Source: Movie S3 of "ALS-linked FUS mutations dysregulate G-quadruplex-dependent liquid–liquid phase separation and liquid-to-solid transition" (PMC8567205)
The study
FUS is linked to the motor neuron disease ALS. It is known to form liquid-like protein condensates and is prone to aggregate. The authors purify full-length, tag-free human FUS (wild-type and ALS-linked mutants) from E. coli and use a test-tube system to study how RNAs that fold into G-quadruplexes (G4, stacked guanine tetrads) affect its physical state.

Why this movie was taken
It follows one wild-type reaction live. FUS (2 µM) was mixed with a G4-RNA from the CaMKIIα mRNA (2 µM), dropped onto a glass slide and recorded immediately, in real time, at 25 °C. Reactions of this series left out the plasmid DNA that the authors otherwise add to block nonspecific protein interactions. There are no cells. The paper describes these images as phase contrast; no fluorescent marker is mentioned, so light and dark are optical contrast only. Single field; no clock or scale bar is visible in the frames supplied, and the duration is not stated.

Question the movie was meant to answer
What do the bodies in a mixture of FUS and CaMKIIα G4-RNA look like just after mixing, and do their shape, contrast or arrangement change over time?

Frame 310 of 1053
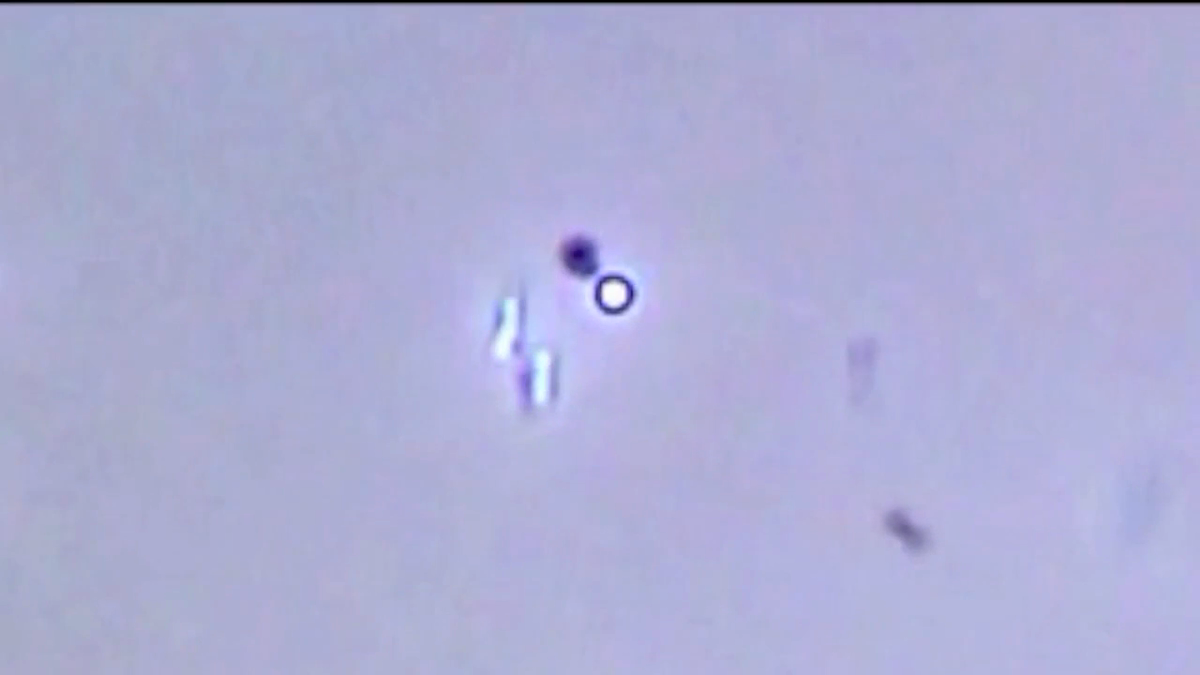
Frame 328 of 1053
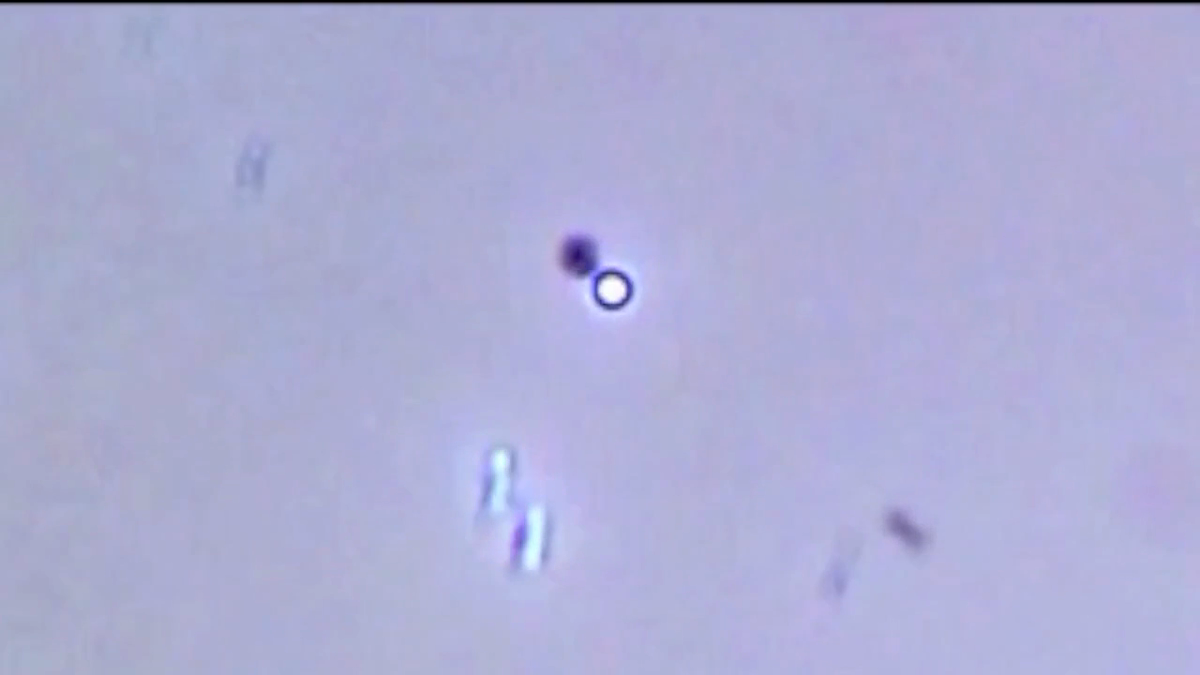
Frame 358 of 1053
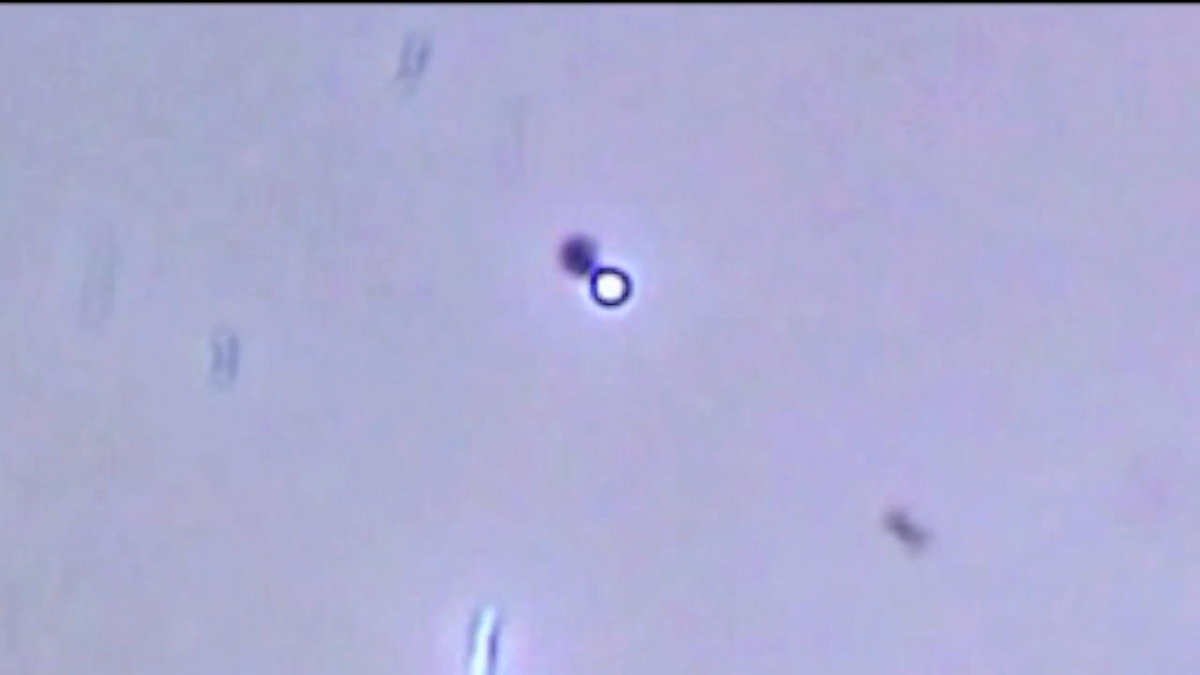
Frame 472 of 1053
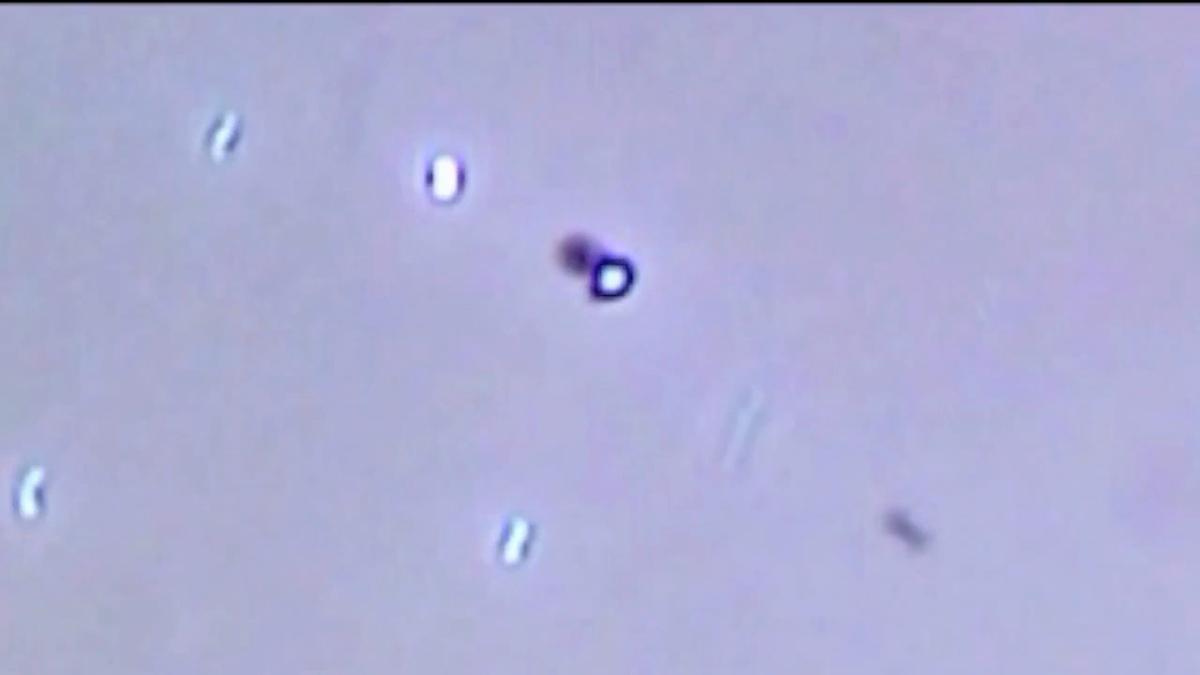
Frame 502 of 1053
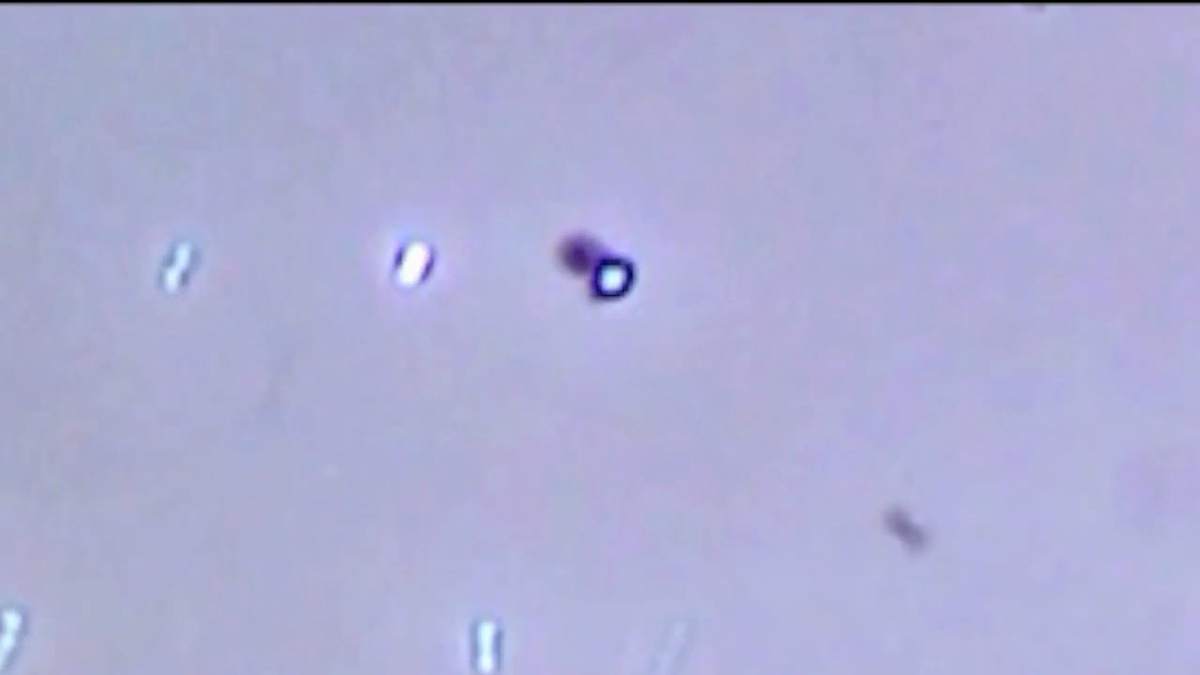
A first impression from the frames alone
A droplet bright for over 300 frames begins to collapse only when it meets a collapsed neighbour. Seen: the large FUS-RNA droplet keeps its size, bright core and thin rim from frame 1 to about 330. It then shifts toward the dark body, the gap closes by about 358, and its rim thickens at that time and first on the contact side. It becomes angular by about 451, and its core shrinks steadily to the end. Established: pre-formed solid can seed hardening of condensates in other protein systems. Inference: collapsed FUS-RNA material may trigger conversion of a metastable neighbour by contact. The third droplet collapsed alone, so contact is not required. It may shorten the wait in a droplet that would otherwise stay bright.

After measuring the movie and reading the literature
Neighbouring protein droplets collapse one after another
A large FUS–RNA droplet stays bright for about a third of the movie, moves up against an already flattened neighbour and then spreads and darkens, an event the paper itself shows; whether the touch causes the change cannot be told from five such droplets.

What cannot be tested comes first: depth, material state and inert-bead or passivated-glass controls are absent, so the cause stays open.

In this test-tube reaction a FUS–RNA droplet appears as a bright core inside a dark rim. The large droplet of Movie S3 keeps that look for about 360 frames. A small droplet beside it darkens and flattens first. From frame 329 the large one moves some 13 pixels toward this dark body, against the stream of particles, while a mark on the glass hardly moves. The gap closes at 329, earlier than the first reader said. The rim thickens nearly all round, and the core fades from 385-391. The pair's footprint grows by about 70%, so 'collapse' is spreading and darkening, not shrinking. The observation is real; thickening first on the contact side cannot be judged.

Does contact cause it? Five droplets darken in the three movies. Three of five are in optical contact with a dark body by then. Sustained contact precedes core loss by 56-62 frames in S3 and 48 in S2; in S1 the gap closes as the core goes. Two of two isolated resting droplets in S2 stay bright. These favour contact. Against it, two of five darken without a dark neighbour, and about 86 frames of earlier touching in S2 did nothing.

I lean, at about 45%, to adhesion and spreading on glass or on the neighbour's deposit. Area grows in the four cases measured, and four of five darkenings begin near the end of a movement. But rest alone does not predict collapse: the S1 droplet, the S3 droplet before contact and two S2 droplets all rested while bright. A contact trigger is about 30% likely. Wetting goes with faster maturation of α-synuclein condensates; FUS hardens from its surface, but over days. Five events picked by the authors, with two RNAs, allow no statistics and no claim beyond these droplets.

The paper already reports the event. Its movie legend says adjacent droplets collapsed in sequence, and Figure 6C shows this very pair at 0, 4 and 30 seconds. Supplementary Figures S8-S10 add no contact timing. What remains is the lags, the motion against the flow and the counter-examples. Verdict: a true, published observation whose causal reading is undecided.

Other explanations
(1) Contact with collapsed material triggers or hastens conversion (first reader), about 30%. For: 3 of 5 darkenings follow or coincide with gap closure; the last continuous contact precedes core loss by similar times in S3 and S2 (56-62 and 48 frames); in S1 the gap closes as the core goes; 2 of 2 isolated resting S2 droplets stay bright. Against: 2 of 5 darkened without a dark neighbour; about 86 frames of earlier S2 touching had no effect; S1's lag is near zero and its closing gap may be the spreading itself; its preceding shift is up-left while the faint body lies to the right; contact is in projection; the authors chose the events. (2) Independent ageing with random waits, about 18%. For: lone collapse and varied waits. Against: onset follows contact or motion. (3) The droplet changes first and this draws it in, about 5%: motion precedes measurable core loss, but early adhesion would be invisible. (4) Focus drift or compression, about 2%: change is progressive, expands the body and differs between neighbours.

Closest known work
PMC8567205 (opened): nearest, the same event; left as new are only the lags, the motion against the flow and the counter-examples. PMC12661020 (opened, passages): α-synuclein condensates wet glass and mature faster when they wet more; different protein, hours, no neighbour effect. PMC11288893 (opened, passages): FUS droplets harden from their surface over days and RNA suppresses it; slower, no droplet-to-droplet trigger. PMC9881004 (opened, passages): seeded fibrils and aged droplets of TIA1; not droplet contact. PMC13309791 (opened, passages): re-tests these G4-RNAs with FUS; no contact event in the passages read. Not opened, abstracts only: PMC8811844 (FUS LC arrested coalescence), PMC10888978 (condensate adhesion to glass).

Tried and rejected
Stage drift or flow as cause of the approach: rejected. Thirty-frame keyframe artefact behind the jump at 329: no excess difference at any phase of 30. Contact-side-first thickening as a front: not usable. Rest on the glass as a predictor of collapse: failed in S1, S3 large before contact and two S2 droplets. My earlier statement that S1 sat in contact for 129 frames was wrong: a gap was present until about 120. My earlier S2 lag of about 210 frames counted intermittent touching; last continuous contact gives 48. Two automatic S2 tracks wandered off and were discarded; the a check track uses a path read by eye with local matching, so its gap signal is noisy. First crop missed the pair. S1 positions after about frame 130 are frozen by the tracker.

